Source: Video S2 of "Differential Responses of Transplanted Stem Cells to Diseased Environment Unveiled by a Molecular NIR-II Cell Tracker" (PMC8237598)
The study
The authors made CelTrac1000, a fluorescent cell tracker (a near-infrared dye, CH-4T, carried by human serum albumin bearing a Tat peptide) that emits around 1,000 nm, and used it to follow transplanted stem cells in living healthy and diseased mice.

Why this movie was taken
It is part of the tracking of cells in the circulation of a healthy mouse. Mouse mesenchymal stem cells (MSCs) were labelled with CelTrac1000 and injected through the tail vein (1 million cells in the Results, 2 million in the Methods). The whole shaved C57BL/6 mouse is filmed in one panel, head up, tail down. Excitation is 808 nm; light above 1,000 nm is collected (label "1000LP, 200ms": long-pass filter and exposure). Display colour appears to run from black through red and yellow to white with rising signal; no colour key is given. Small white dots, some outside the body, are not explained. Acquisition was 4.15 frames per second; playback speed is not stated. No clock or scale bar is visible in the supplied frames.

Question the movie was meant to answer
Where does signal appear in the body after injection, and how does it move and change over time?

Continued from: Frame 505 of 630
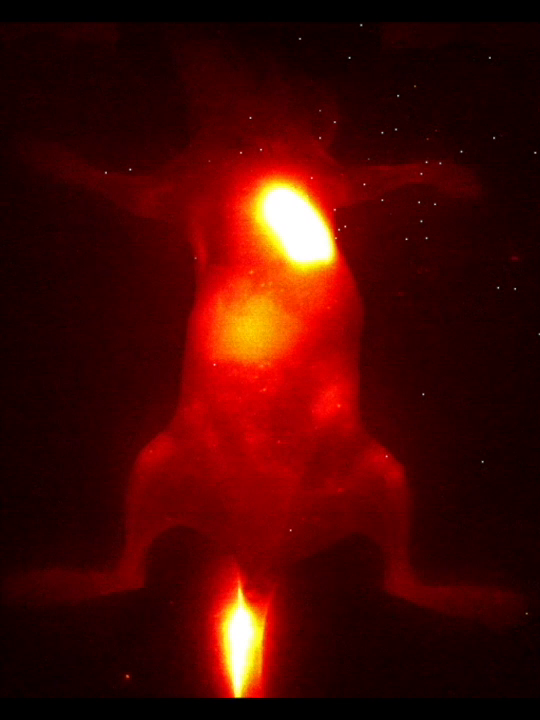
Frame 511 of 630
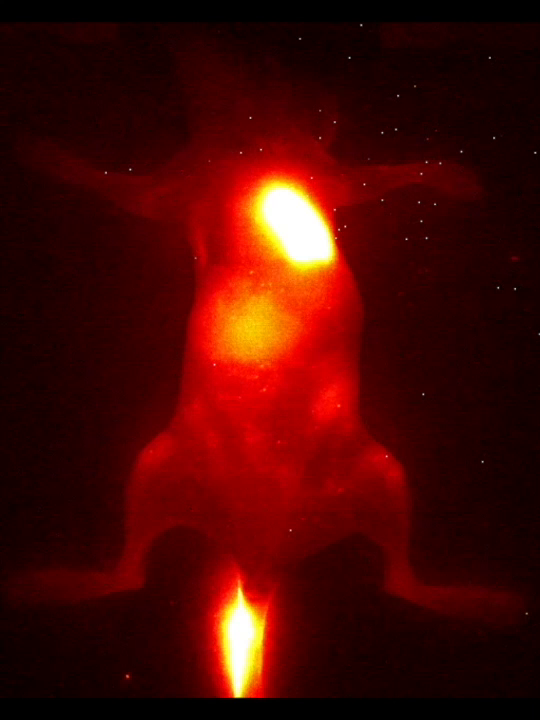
The mouse's labelled cells and dye stay essentially where they were: the chest load, central liver signal and left-flank oval keep their places, and the tail vein sends no new streak into the pelvis. This is at most about 1.5 seconds if no camera image is skipped, too short to judge slow liver uptake or loss from the lungs.

The interval does help with the small CelTrac1000 points. Several, including those in the left flank, mid-abdomen and lower abdomen, hold position throughout, while fainter specks below the liver vary within the noise. Freely flowing blood would carry cells away within a heartbeat or two. The flank point had been creeping along a path before it came to rest at the oval, so a surface mark is unlikely, and a cluster stalled in a small vessel fits best. Dye aggregates could also travel and lodge in this way. The faint spots outside the body have been fixed since early in the movie, so they do not weaken this reading.

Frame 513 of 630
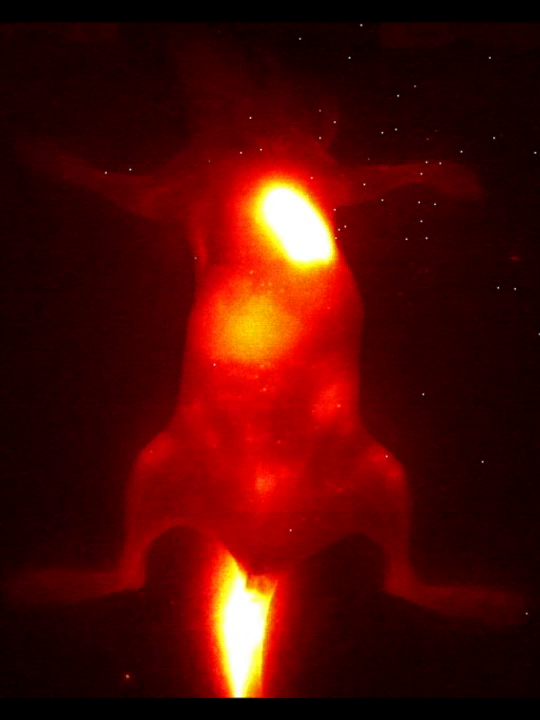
A new pulse of labelled suspension is being pushed from the tail vein into the trunk, so delivery had paused, not ended. In a single step the CelTrac1000 signal at the tail root widens abruptly and extends along the groin, where the pelvis cuts it off sharply, as if the vein passes behind thicker tissue. A soft midline patch appears in the caudal abdomen in the same step, with a dim gap between. Such speed fits pressure on the plunger driving fluid into the pelvic veins and caudal vena cava, and is much too fast for bladder filling. Much of the tail's width is scattered light, and a shift of the tail could add to it.

The patch recurs in the same place with each strong tail surge, which again favours venous blood over gut contents. Chest and liver are unchanged: this pulse has not visibly arrived. The small hip and abdominal points also hold still, consistent with their being lodged.

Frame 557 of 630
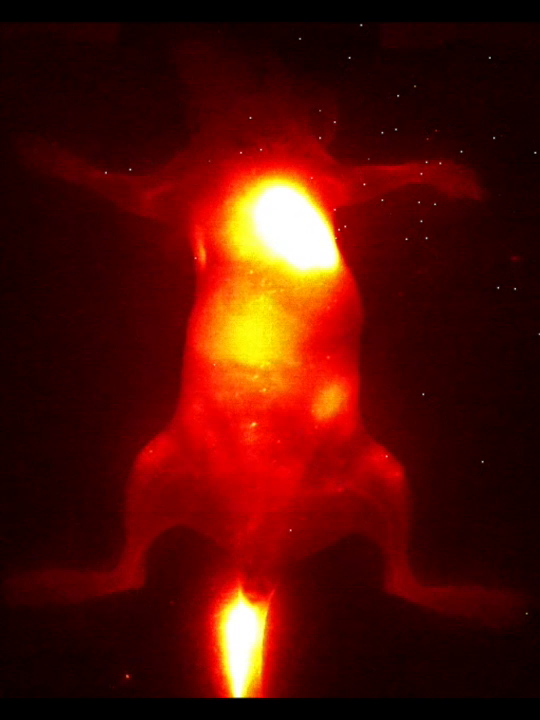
The new pulse of labelled suspension crosses the abdomen and reaches the chest. CelTrac1000 first forms a bright pelvic streak and midline patch, then light behind the bowel and a patch just below the liver. A compact signal next appears on the mouse's right side of the chest, beside the old load, and grows into a rounded mass. From tail to chest this takes at most about 3.5 seconds if no camera image is skipped. The headward order makes the patch below the liver the passing bolus, probably in the caudal vena cava, rather than shifted gut.

The right chest signal falls only slightly by the end, unlike the earlier crescent, suggesting that this pulse loaded part of the other lung; a filled heart and scattered light may contribute.

Once the chest has filled, a narrow streak along the right chest wall below the armpit brightens clearly. It could be a superficial vessel carrying labelled blood, a lymph node or the edge of the right lung. The liver and left-flank oval then brighten too, most clearly late in the interval. That order suits dye or cells passing the lungs into well-perfused organs, making spleen or kidney likelier than bowel for the oval. A brighter midline abdominal point may be a newly arrived MSC cluster, though its route is unseen.

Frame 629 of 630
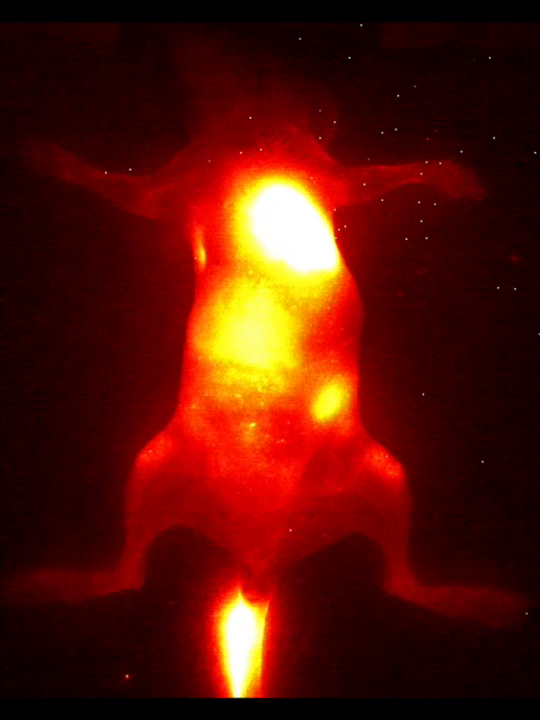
The liver and left-flank organ take up more CelTrac1000 after the last pulse, with no new surge leaving the tail vein. The flank oval brightens fastest in the first third and then nearly levels off. The liver climbs more evenly, slowing gradually but still rising at the end. If no camera image is skipped, this takes at most about 17 seconds, consistent with blood delivering cells or dye that the organs then retain. An early, steep rise suits a strongly perfused organ such as kidney, while spleen would also filter labelled material from blood; the organ remains a guess.

The rounded signal on the mouse's right side of the chest fades at first and then holds steady, keeping most of what the last pulse added, while the main core stays saturated. Part of that signal was therefore probably blood in transit through heart or lung, and the rest may be cells lodged in the right lung, although scattered light from the larger left load could sustain some of it. The main load shows no visible loss, so the movie ends with most signal apparently trapped in the chest.

The streak along the right chest wall and the limbs keep brightening, consistent with dye in the wider circulation. The midline abdominal point stays put, like a lodged cluster, but intact MSCs remain indistinguishable from dye or debris.

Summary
Veins carry tail-injected MSCs to the right heart and then the lung capillaries, where large cells tend to lodge; whatever passes reaches systemic organs. Before the filter change each camera image seems to fill about two and a half movie frames, so at 4.15 images per second that part lasts about 25 s; afterward only upper limits are safe. CelTrac1000 signal enters the tail vein by frame 31 (about 3 s), ascends the abdomen and lights the chest from frame 43 (4 s), first as two arcs, then as a one-sided patch. That patch persists, most simply explained by cells trapped in lung, although the heart is not excluded. Repeated pulses (about 83-213) run from tail to midabdomen in order, while the liver rises clearly by 123 (12 s), the limbs brighten and a left-flank oval emerges by about 161-239. At 259-263 the organs dim together, probably from the switch to 1100LP. Further large pulses cross the abdomen from 367 and 513. Small points appear by 425, creep along narrow paths and stop. After the last pulse the right chest, liver, oval and a right chest-wall streak brighten, while the main chest core stays saturated.

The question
The movie answers this largely for the dye and partly for the cells. It shows where signal appears and in what order: tail vein (31), caudal abdomen (33), below the liver (37), chest (43), liver (123), left flank (by 161-239) and moving abdominal points (425-505). Each strong tail surge ascends to the chest, as expected for the caudal vena cava, so injection was pulsed. The chest holds its main signal throughout. The movie does not show whether liver and flank signal is intact MSCs, debris or free dye; other work recovered viable MSCs only from lung after intravenous injection (PMC3458305). Points creeping and stopping support clusters in small systemic vessels, but no path from chest to points is seen, and saturation would hide modest chest loss. The caption's "MSC clusters out from lung and heart" is therefore plausible but unproven here. The filter change prevents comparing brightness across the whole movie.

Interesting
1. The main chest load stays on the mouse's left (47-629), although the first arrival lit both sides (43) and the last pulse entered on the right (527), where about three-quarters of its gain remained at the end. Uneven pulmonary delivery or retention in the heart could explain this, and scattered light may add to the right side. I am confident of the asymmetry but unsure of its cause. Imaging excised heart and separate lung lobes, in several mice, would test it.

2. A point creeps down the left flank, pauses and comes to rest at the flank oval (421-505), while others move in different directions. This looks like clusters lodging in small vessels. I am confident of the motion but not that the points are cells or that one particle made the whole track. Labelling MSCs with a second, genetic marker and imaging the tracked spot by histology would settle it.

3. A narrow streak along the right chest wall near the armpit brightens only after the last pulse fills the chest (from about 531) and keeps rising to 629. It could be a superficial vessel, an axillary lymph node or the edge of the right lung. I am confident of the timing, but not of its identity. Close-up imaging with a vascular dye, then dissection, would settle this.

